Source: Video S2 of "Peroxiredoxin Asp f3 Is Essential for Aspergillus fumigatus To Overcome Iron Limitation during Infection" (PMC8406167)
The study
The authors study peroxiredoxins (peroxide-detoxifying enzymes), among them Asp f3 and its relative Af3l1, using mutants that lack one or more of them, and test how these grow and survive under oxidative stress and when iron is scarce.

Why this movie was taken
It is one of three example videos, from 12, 24 and 72 h of incubation, used to judge the state of individual hyphae; this one is the 24 h sample. The strain lacks af3l1 and has aspf3 under a doxycycline-inducible promoter; no doxycycline was given, so aspf3 is repressed. Conidia were inoculated in RPMI 1640 with 100 ng/ml FeSO4 and 200 µg/ml lactoferrin, which binds iron, at 37°C with 5% CO2. Green is GFP targeted to mitochondria; the grey background appears to be bright-field. Single panel, laser scanning microscope; optical stacks covering the whole hypha. 6 frames; interval not stated, no clock printed. Scale bar 7.5 µm.

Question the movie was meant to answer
What form do the mitochondria have in this hypha at 24 h, and do they change between frames or not?

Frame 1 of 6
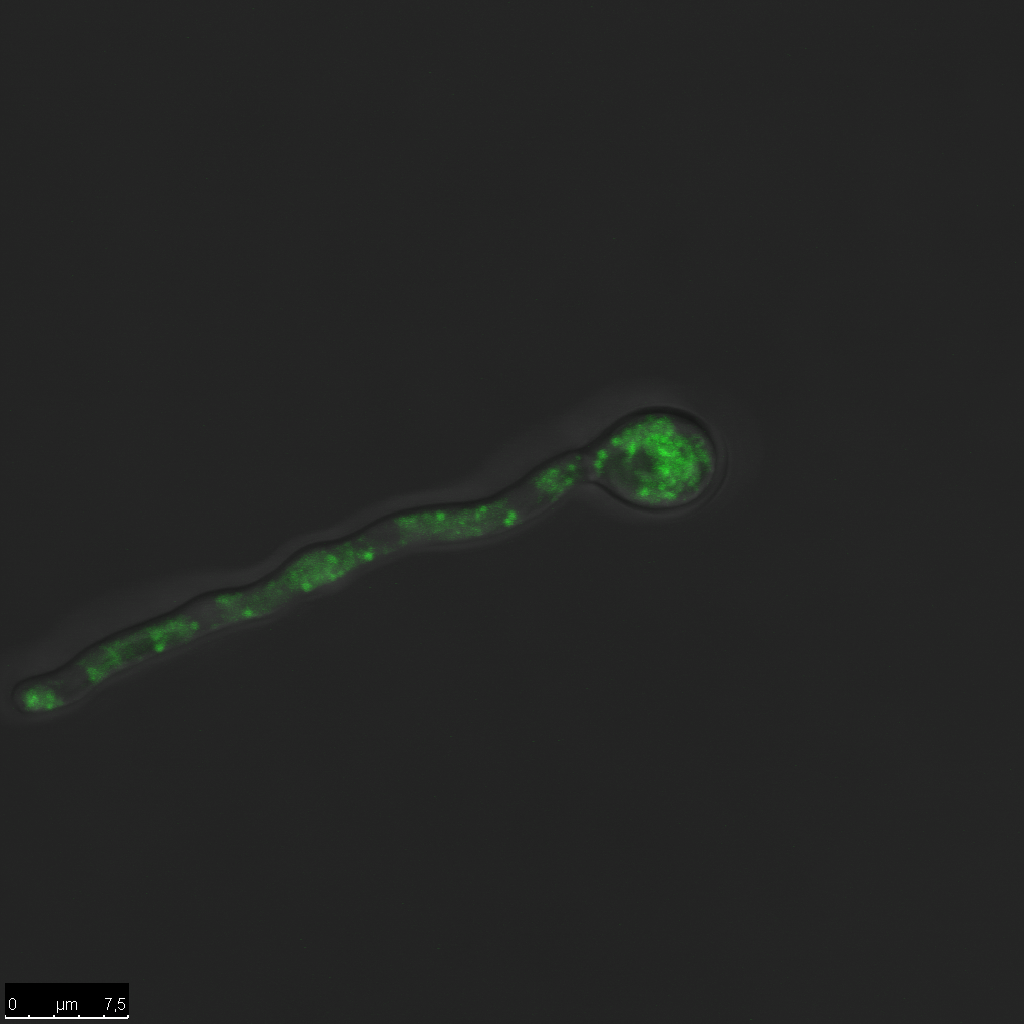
This is a young *Aspergillus fumigatus* germling: a conidium has swollen to about 7 µm and sent out one unbranched germ tube, roughly 40 µm long. Germ tubes normally extend at the tip, fed by secretory vesicles and by mitochondria that supply ATP. In healthy hyphae of this mould, mitochondria are known to form a tubular network that moves, divides and fuses. Their respiratory chain needs iron for haem and iron-sulphur clusters, and it leaks peroxide that peroxiredoxins help remove. Here Af3l1 is absent, Asp f3 is repressed and lactoferrin withholds iron, so the movie asks whether the mitochondria keep their network and dynamics.

The conidium has clearly germinated and grown with polarity, but a tube this short and unbranched after 24 h suggests slowed or arrested growth. The mitochondrial GFP lies in rounded dots and short pieces, crowded in the swollen conidium and scattered along the tube to its tip, so the mitochondria look largely fragmented. Fainter haze between the dots could be GFP in the cytosol, from poor import or leakage, or blurred thin mitochondria in the stack. GFP-poor gaps are probably vacuoles or nuclei. Fragmentation fits stress but does not prove death; whether these organelles still move needs the next frames.

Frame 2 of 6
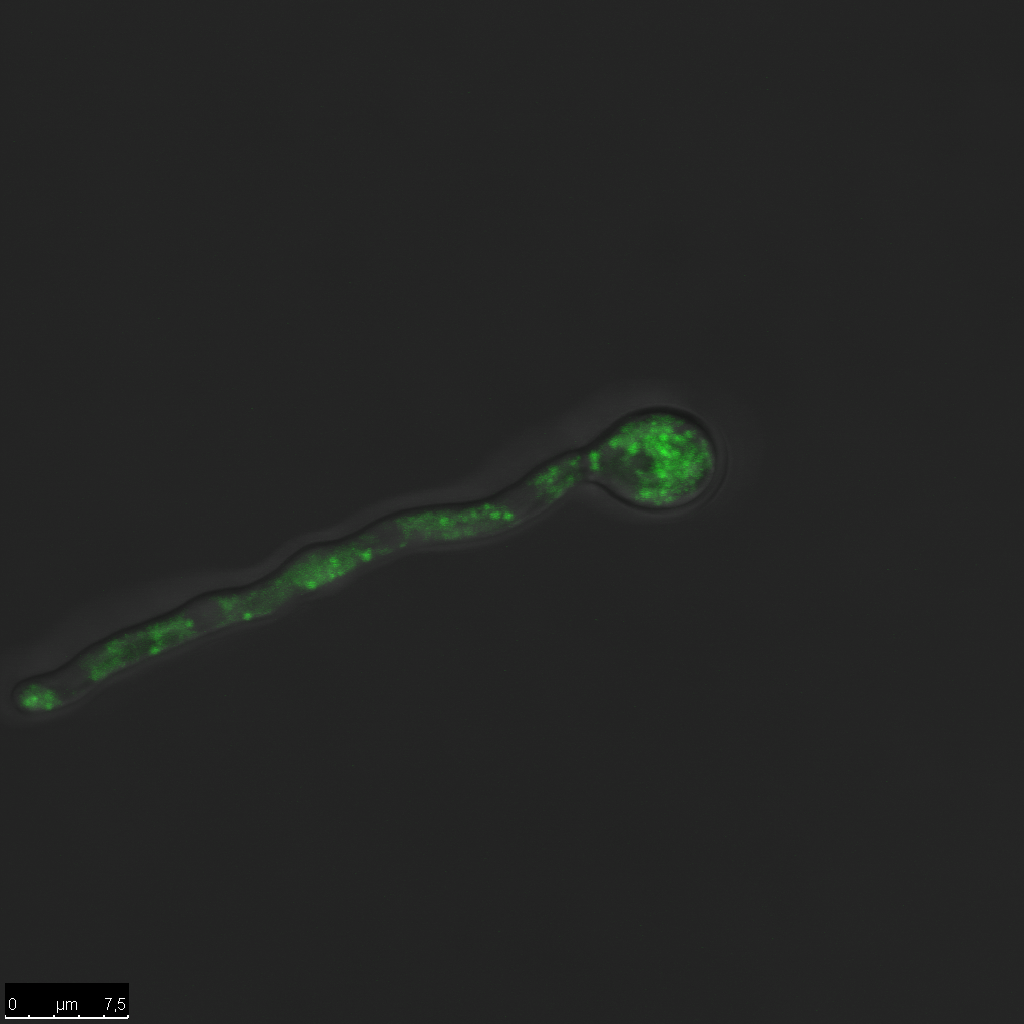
The mitochondria are still shifting, but only over short distances, so this germling's cytoplasm is probably not rigid or fixed. The clearest change is in the tube, a few micrometres from the conidium: two dots that touched now sit about 0.8 µm apart, because one has moved roughly 0.9 µm toward the tip while its partner moved less. This could be two neighbours parting or a dumbbell-shaped mitochondrion dividing; one step cannot tell them apart. Other dots farther along the tube have stayed almost exactly where they were.

Inside the conidium the crowded dots have rearranged around GFP-poor space that holds its place, as a vacuole would: a large area next to the neck and a smaller pocket among the mitochondria. The pair at the neck has realigned, shifting by about half a micrometre or less.

Motors on the cytoskeleton or slight cytoplasmic flow could drive this, but passive jiggling of small, detached organelles might look similar. Local movement therefore hints at life without proving it. The mitochondria remain dots and short pieces, with no clear tubules re-forming, so the fragmented state persists. The tip has not visibly extended, though with an unknown interval this cannot establish growth arrest.

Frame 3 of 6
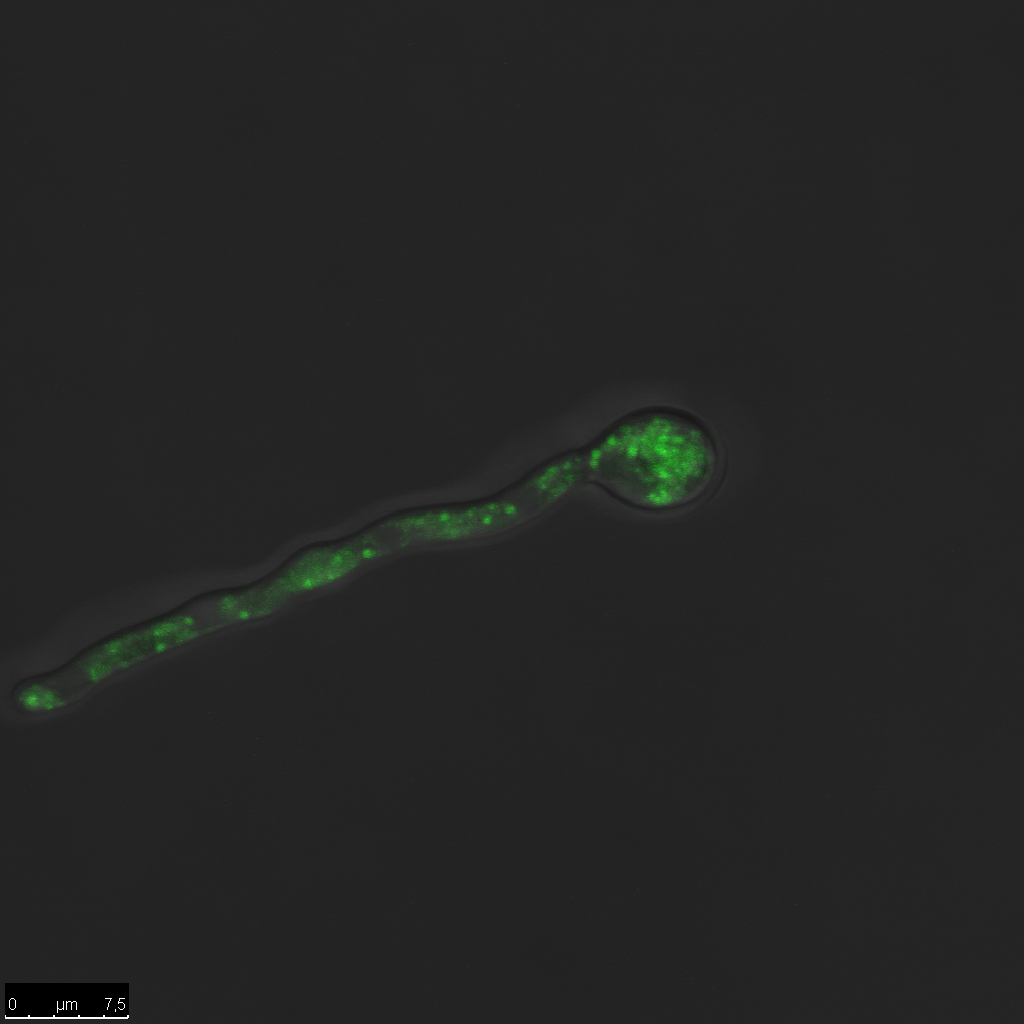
Individual mitochondria are still moving independently of their neighbours, so the whole germling drifting cannot explain the motion. Partway along the tube, the two dots that had parted have moved from about 0.8 to 1.6 µm apart. One took a further step of about 0.6 µm, toward the tip and across the hypha, while the other moved about 0.4 µm mostly toward the opposite wall. They were already separate, so this step is not fission. Both motor-driven transport and passive jiggling remain possible.

In the conidium, the small GFP-poor pocket among the mitochondria has largely filled in, while the space next to the neck has cleared along one wall. The space as a whole keeps about the same area, so it has changed shape rather than grown. A vacuole deforming, or mitochondria sliding over and around it, would both do this.

The mitochondria still form no continuous tubules. Haze persists in the swollen stretch of the tube while some dots there have become less distinct, which fits either cytosolic GFP or thin organelles too fine to resolve. The tip has not visibly advanced.

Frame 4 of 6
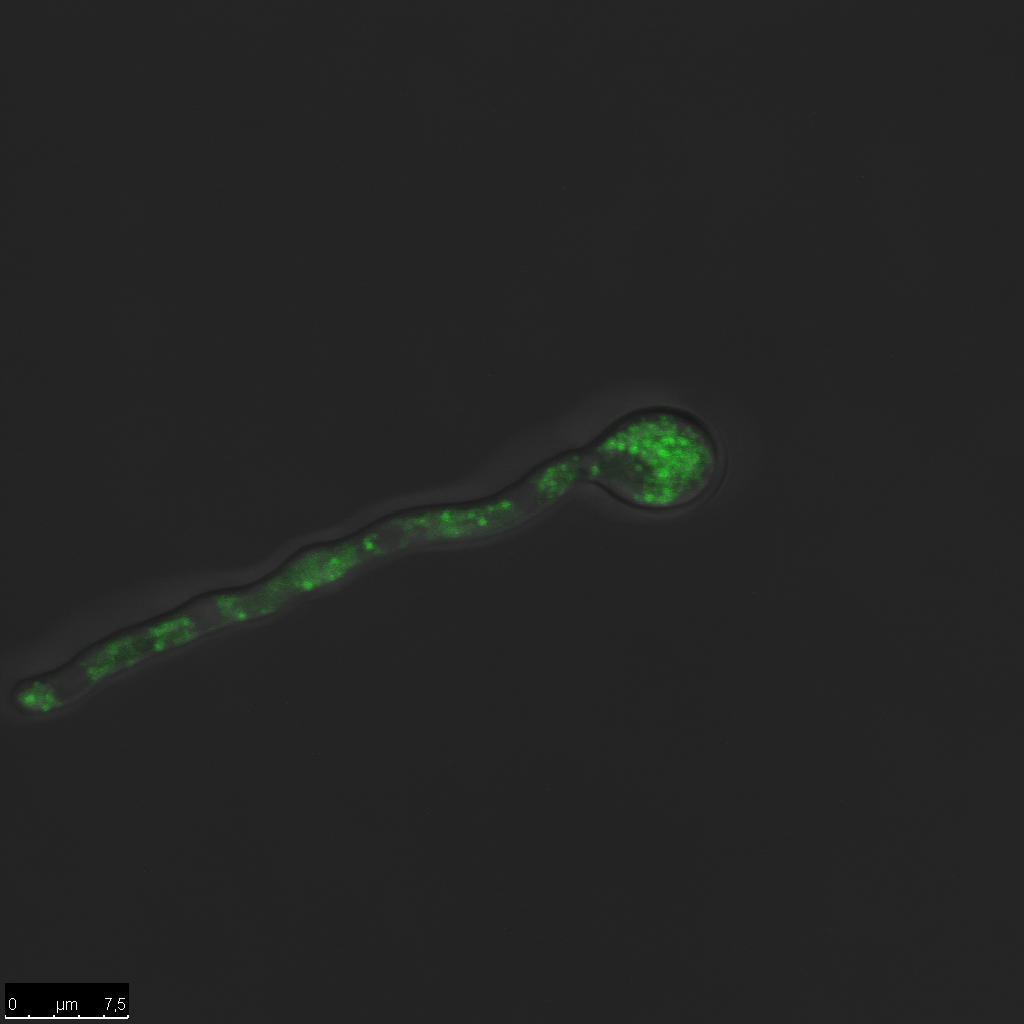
The mitochondria keep rearranging locally while staying in pieces. At the neck, where two dots sat together, only one is now distinct, about 0.4 µm from the nearer one's former place. Its partner may have moved into the conidium, where an extra dot has joined the row beside the neck, or may overlap with another. Fusion cannot be claimed from one step.

Inside the conidium, rounded mitochondria now line one shoulder of the GFP-poor space beside the neck, and the space itself persists. That fits a vacuole with organelles packed around it, its outline shifting slightly. Along the tube, one dot beside a GFP-poor gap has moved about 0.5 µm across the hypha, while a bright one in the swollen stretch barely moved. The dot that had been leaving its neighbour behind has gone about 0.3 µm farther toward the tip, continuing its earlier direction. The moves are therefore mixed, with at least one dot making net tipward progress.

Near the tip, some GFP looks like a short rod, but this may be neighbouring dots in line. The haze in the swollen stretch remains unexplained, and the tip shows no visible growth.

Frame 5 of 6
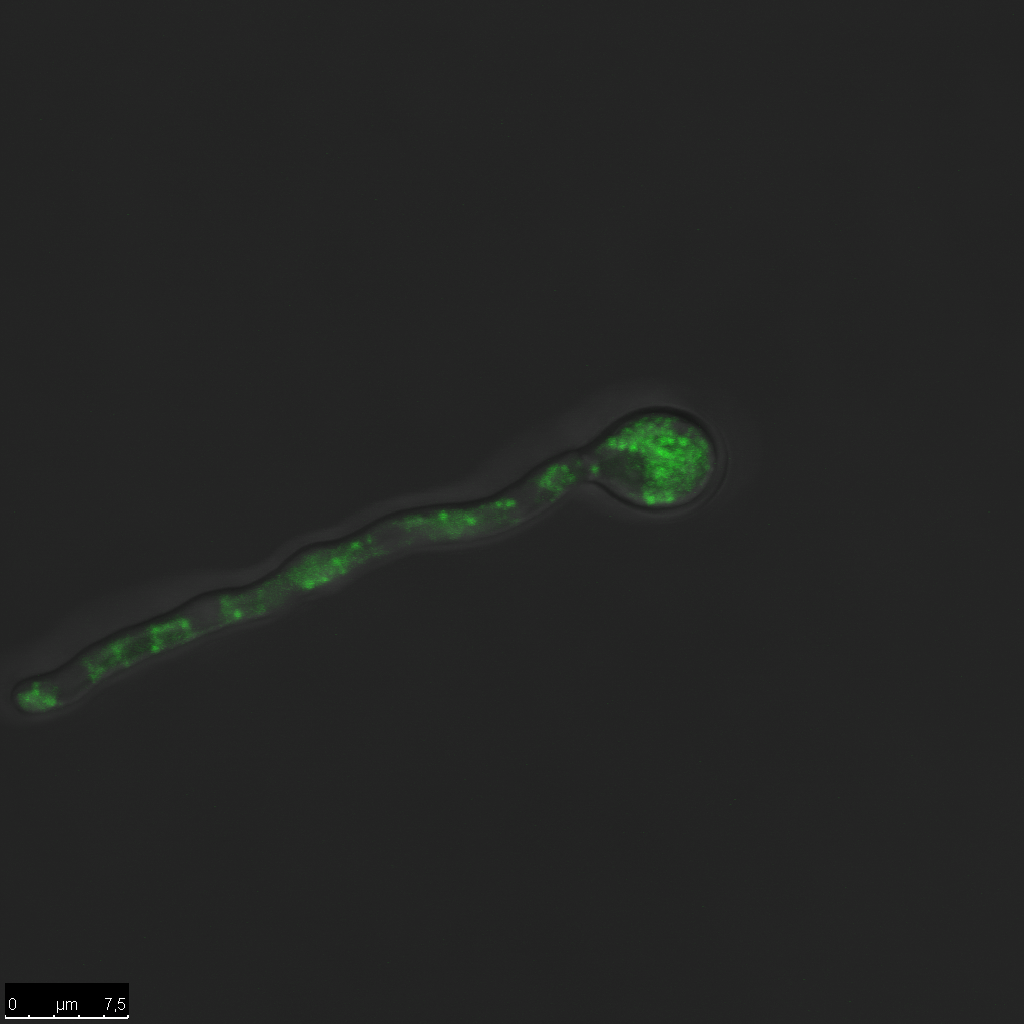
The mitochondria are still making short, separate moves with no network re-forming. The bright one beside the GFP-poor gap has left its place, and a similar, dimmer dot now lies about 0.8 µm tipward, at the edge of the swollen stretch. It may be the same organelle, but a faint dot remains near the old site, so two organelles that had overlapped could also have parted. Nearer the conidium, the dot that had been stepping toward the tip has probably moved another 0.7 µm that way and now lies over or against a fainter one. The dot at the neck and the brighter ones in the swollen stretch have hardly moved, again arguing against whole-cell drift or bulk flow.

In the conidium, the GFP-poor space has a clearer edge, and a dot previously lying within or over it is gone. The row of mitochondria on its shoulder has held position. A vacuole shifting or enlarging slightly could do this, as could the dot sliding into the crowd at its rim.

Nearer the tip, GFP outlines a gap, probably mitochondria packed around a vacuole or nucleus; the apparent rods there may still be dots in line. The tip has not visibly advanced.

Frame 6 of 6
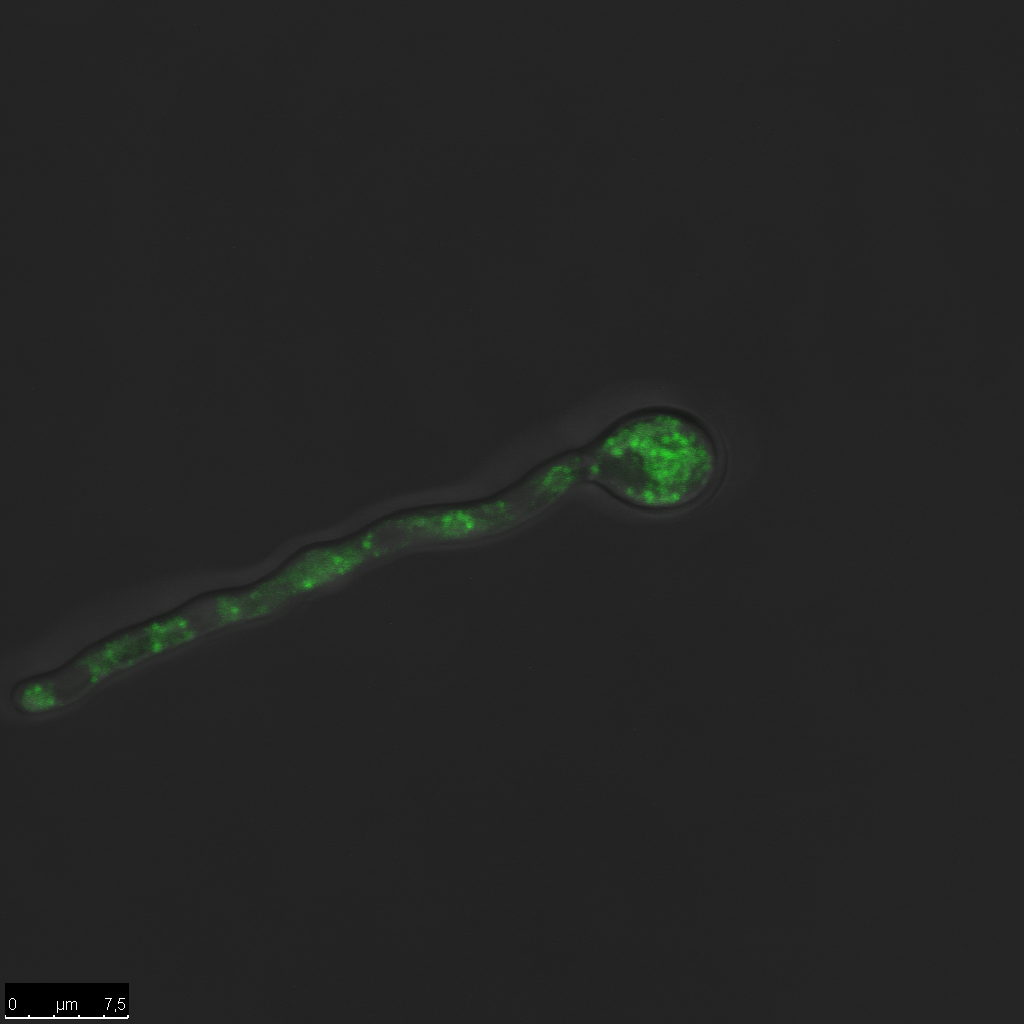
The mitochondria are still changing places. A bright dot again sits beside the GFP-poor gap, while the one at the edge of the swollen stretch, about 0.7 µm tipward, is gone; if this is one organelle it has gone back. Others have kept one direction. The dot that left its touching neighbour at the start now lies about 1.7 µm tipward of where it was in frame 2, within a small cluster of dots around a gap, perhaps a nucleus or vacuole. Two dots closer to the tip have each crept about 0.7–0.8 µm tipward over the whole movie. Slow transport along the cytoskeleton would give such runs, but so could slight flow in part of the tube. The neck dot and two in the swollen stretch stayed put, so some are probably tethered or confined.

In the conidium, the row on the shoulder of the GFP-poor space has broken up, and those along the opposite wall have spread apart. Near the tip, the outlined gap is still there, bordered by dots joined by fainter GFP, so beaded chains or very short rods cannot be separated from dots in line.

Across the movie, then, the mitochondria stay fragmented yet mobile. That suggests a stressed but probably living germling. The tip never visibly advanced.

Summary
A germinating *A. fumigatus* conidium extends a germ tube by tip growth, using ATP that mitochondria help to supply. Respiration needs iron and generates peroxide, which peroxiredoxins help remove. This germling lacks Af3l1, has Asp f3 repressed and has lactoferrin binding its iron. At 24 h it has one unbranched tube, roughly 39 µm long. In frame 1 its mitochondria are already dots and short pieces, crowded in the conidium and scattered to the tip, where healthy hyphae have a tubular, highly dynamic network (PMC5960683). From frame 2 to frame 6 they rearrange by about 1 µm or less per step, independently of each other. A touching pair parts between frames 1 and 2, and one of its dots probably travels on about 1.7 µm tipward by frame 6. Two others creep tipward by 0.7–0.8 µm, one near a gap probably goes out and back, and some stay put. In the conidium, mitochondria shift around a persistent GFP-poor space, probably a vacuole, which changes shape. No network re-forms and the tip does not visibly advance. The frame interval is unknown, so speeds cannot be given.

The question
The mitochondria are fragmented in all six frames, and their arrangement changes between frames. The movie answers both points clearly for this one hypha. The fine pattern of mitochondrial GFP correlates at about 0.74 between neighbouring frames and falls to about 0.42 from first to last, although the hypha itself hardly drifts. The companion movies put this in context. At 12 h, another germling of the strain, described by the authors as tubular and dynamic, changes about as much (0.69 to 0.47). At 72 h, this same hypha keeps its pattern almost unchanged (0.99 to 0.98) once its slow drift is removed. The 24 h motion is therefore not imaging noise or something any fragmented hypha would show, provided the unstated intervals are similar. It points to a living cytoplasm, although whether motors, flow or looser packing drives it is not shown. In this mould, killing by peroxide brings complete, irreversible fragmentation together with arrested mitochondrial dynamics (PMC5960683); this hypha at 24 h has the first without the second. Without an iron-replete or aspf3-expressing control, the movies cannot show that peroxiredoxin loss or iron scarcity caused the fragmentation.

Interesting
1. Growth seems to stop before the mitochondria do. The companion movie at 72 h shows the same hypha with the same bends, no branch and the same tube length, about 39 µm, so the tip had probably stalled by 24 h while its mitochondria still moved. I am fairly confident for this one hypha. Add doxycycline or iron at 24 h and at 72 h and watch whether the tip resumes: recovery only at 24 h would mark mitochondrial arrest as the point of no return.

2. The conidium looks densely packed and the tube sparse, with nearly twice the mitochondrial GFP per area in the conidium. But each holds about half of the total signal, and their volumes look roughly similar, so the contrast may come largely from the conidium's thickness. Poor export into the tube is not needed to explain it. Measure mitochondrial volume per cytoplasmic volume in three dimensions, with and without doxycycline or added iron.

3. One dot stays at the neck from frame 4 to frame 6 while others move, some of them tipward for several frames. It could be tethered, or trapped by a narrow passage. I am moderately sure it is confined, not why. Track dots at short intervals, then depolymerise microtubules or actin, or deplete ATP: active runs should stop, and tethered dots might be released.

